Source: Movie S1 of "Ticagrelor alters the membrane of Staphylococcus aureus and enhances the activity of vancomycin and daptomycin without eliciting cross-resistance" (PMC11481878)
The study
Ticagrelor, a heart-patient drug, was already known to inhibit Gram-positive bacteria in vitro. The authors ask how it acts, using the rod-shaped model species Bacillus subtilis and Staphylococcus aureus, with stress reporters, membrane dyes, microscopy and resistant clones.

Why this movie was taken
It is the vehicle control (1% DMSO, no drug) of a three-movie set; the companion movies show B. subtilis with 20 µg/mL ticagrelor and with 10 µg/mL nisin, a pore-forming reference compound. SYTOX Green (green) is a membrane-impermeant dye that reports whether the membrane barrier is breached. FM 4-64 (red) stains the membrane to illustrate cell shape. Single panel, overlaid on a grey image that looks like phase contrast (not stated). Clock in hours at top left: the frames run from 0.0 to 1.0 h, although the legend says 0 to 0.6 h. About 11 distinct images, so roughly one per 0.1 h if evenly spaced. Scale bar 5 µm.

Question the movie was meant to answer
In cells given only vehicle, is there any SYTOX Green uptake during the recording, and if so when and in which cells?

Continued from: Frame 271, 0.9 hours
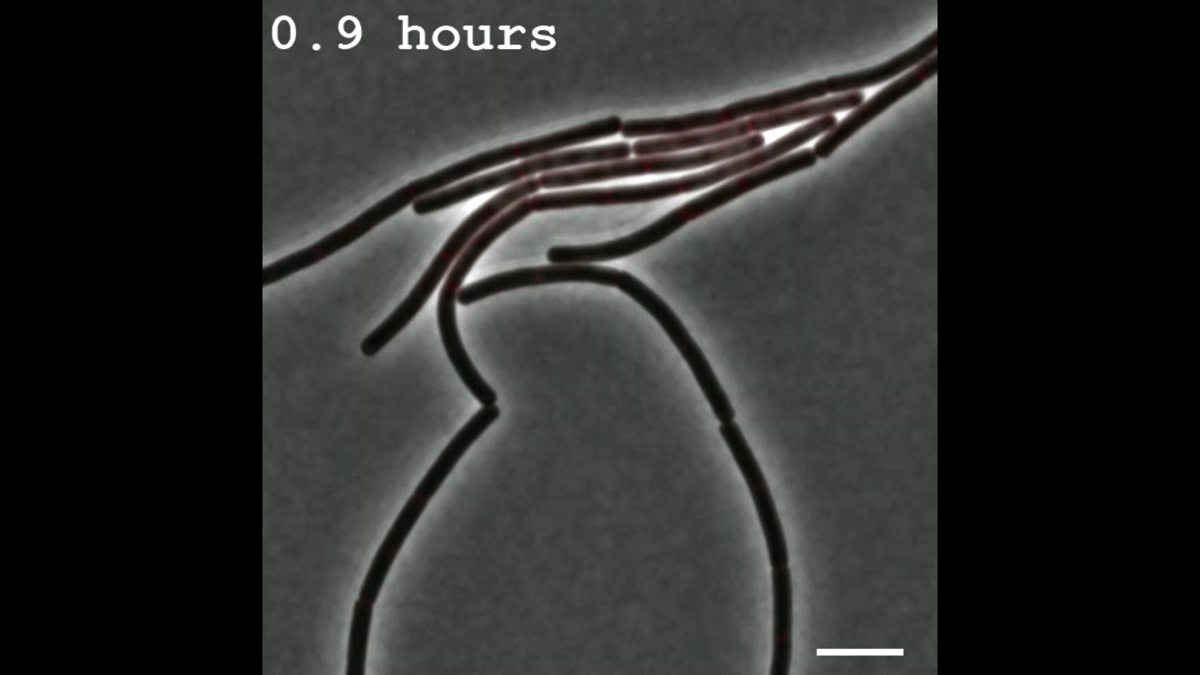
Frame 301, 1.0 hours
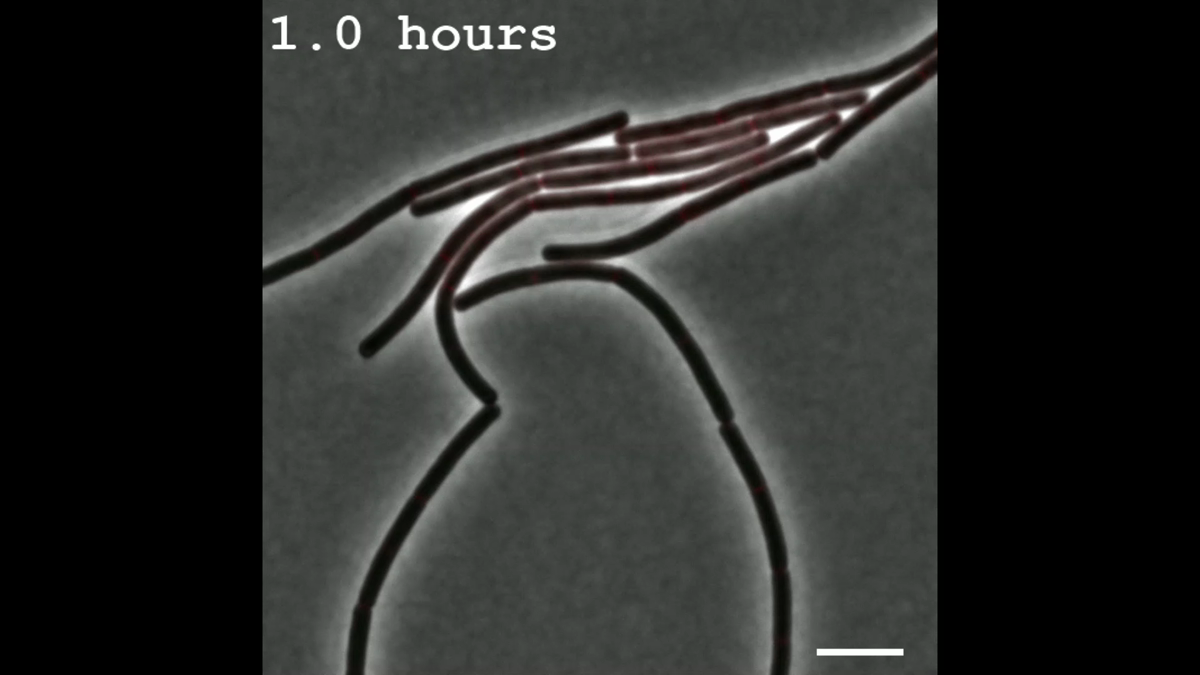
The cells gain only about 2% again, in isolated and crowded regions alike. This strengthens the case for a real slowdown: even allowing for rounding, the last two steps should span about 6 minutes or more, enough for about 20% growth at the previous pace, yet together they bring under 5%. If the clock is right, growth has truly slowed; oxygen shortage, nutrient depletion or light damage could all slow every cell together. But the clock disagrees with the legend, so closely spaced late images remain possible. FM 4-64, which had dimmed at every earlier step, no longer fades, as expected if growth had been diluting it.

The clearest event is mechanical. In the uppermost row, two poles that met end to end slip past each other and now overlap slightly. Their wall link had probably already been cut, and continued elongation pushed them until they buckled sideways. No convincing new FM 4-64 septum appears.

SYTOX Green remains excluded from every visible cell through the final frame, including dividing, separating and bent ones. Vehicle, dyes and imaging therefore caused no detectable breach, though cells that left the field cannot be assessed.

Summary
*B. subtilis* cells elongate by inserting wall along their sides, divide by building septa near mid-cell, and stay linked until autolysins cut the shared wall. The membrane holds their ion gradients and should keep SYTOX Green from DNA.

From 0.0 to 0.8 h, the cells gained about a fifth to a quarter in length in most steps at steady width. The larger gain at 0.4 h, about 45%, probably reflects a longer interval. The top of the right chain grew from 8.5 to 32 µm by 0.6 h, a doubling time near 19 minutes by the clock. FM 4-64 showed successive rounds of septation: of four compartments that began near 3 µm, three had septa by 0.4 h and the last by 0.6 h. Four other cells, born at 0.2 h, divided in turn at about 0.6–0.7 h, fitting division tied to growth.

From 0.2 h, joints opened and freed poles slid past each other, turning two chains into packed groups. From 0.7 h, growth against contacts curved cells and chains. At 0.9 and 1.0 h, length gains fell to about 2–3%, from a real slowdown or shorter intervals. At 1.0 h, two end-to-end poles slipped into overlap. No visible cell lysed.

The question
No. There is no SYTOX Green uptake in any visible cell from 0.0 through 1.0 h, so there is no onset time or affected cell to name. Dividing cells (0.1–0.8 h), freshly separated poles (0.2, 0.3 and 0.5 h) and strongly bent cells (0.8–1.0 h) all excluded it. The paler cells in the packed rows (0.6–1.0 h) also lacked signal and kept elongating at the same rate as their neighbours.

The movie answers clearly for visible cells: vehicle, dyes and imaging caused no detectable breach. The companions show that the dye reports uptake in this kind of recording: with nisin, some cells are already positive at 0.0 h and all visible ones by 0.1 h, and with ticagrelor the first signal appears at 0.2 h. Cells that left the field cannot be judged. Weak, brief leaks could be missed, and the display scaling of the three movies may differ.

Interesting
1. Elongation nearly stopped in isolated and crowded cells alike after 0.8 h. Oxygen or nutrient shortage or light damage could slow all cells while leaving the membrane closed. Up to 0.8 h, one growth rate of about a fifth per 5 minutes fits every clock reading if an image is missing before 0.4 h, which favours a real slowdown. Confidence is low to moderate because the clock and legend disagree. Original timestamps, unilluminated fields and reduced light doses would test it.

2. Early septa appeared in cells of about 6–7 µm, but several later ones near 8 µm. Division may have been delayed relative to growth by stress, DMSO or dye. Confidence is low: few cells were followed, the long step before 0.4 h lets cells lengthen unseen, and fading FM 4-64 hides early septa, of which faint traces were already present in some cells at 6.5–8.5 µm at 0.5 h. Tracking FtsZ-GFP with and without DMSO and dye would test it.

3. FM 4-64 dimmed strongly, especially in isolated cells, while packed cells looked brighter. Dilution by growth is the likelier main cause: the first two steps dim about as much as the membrane lengthens, and the fading stops at 0.9–1.0 h when elongation does, although imaging continues. Light bleaching may add to it, and overlapping blur probably brightens the packed rows; altered membrane binding is less likely. I am confident of the dimming, moderately so of its cause. Varying exposure, replenishing dye and measuring isolated cells would separate these.

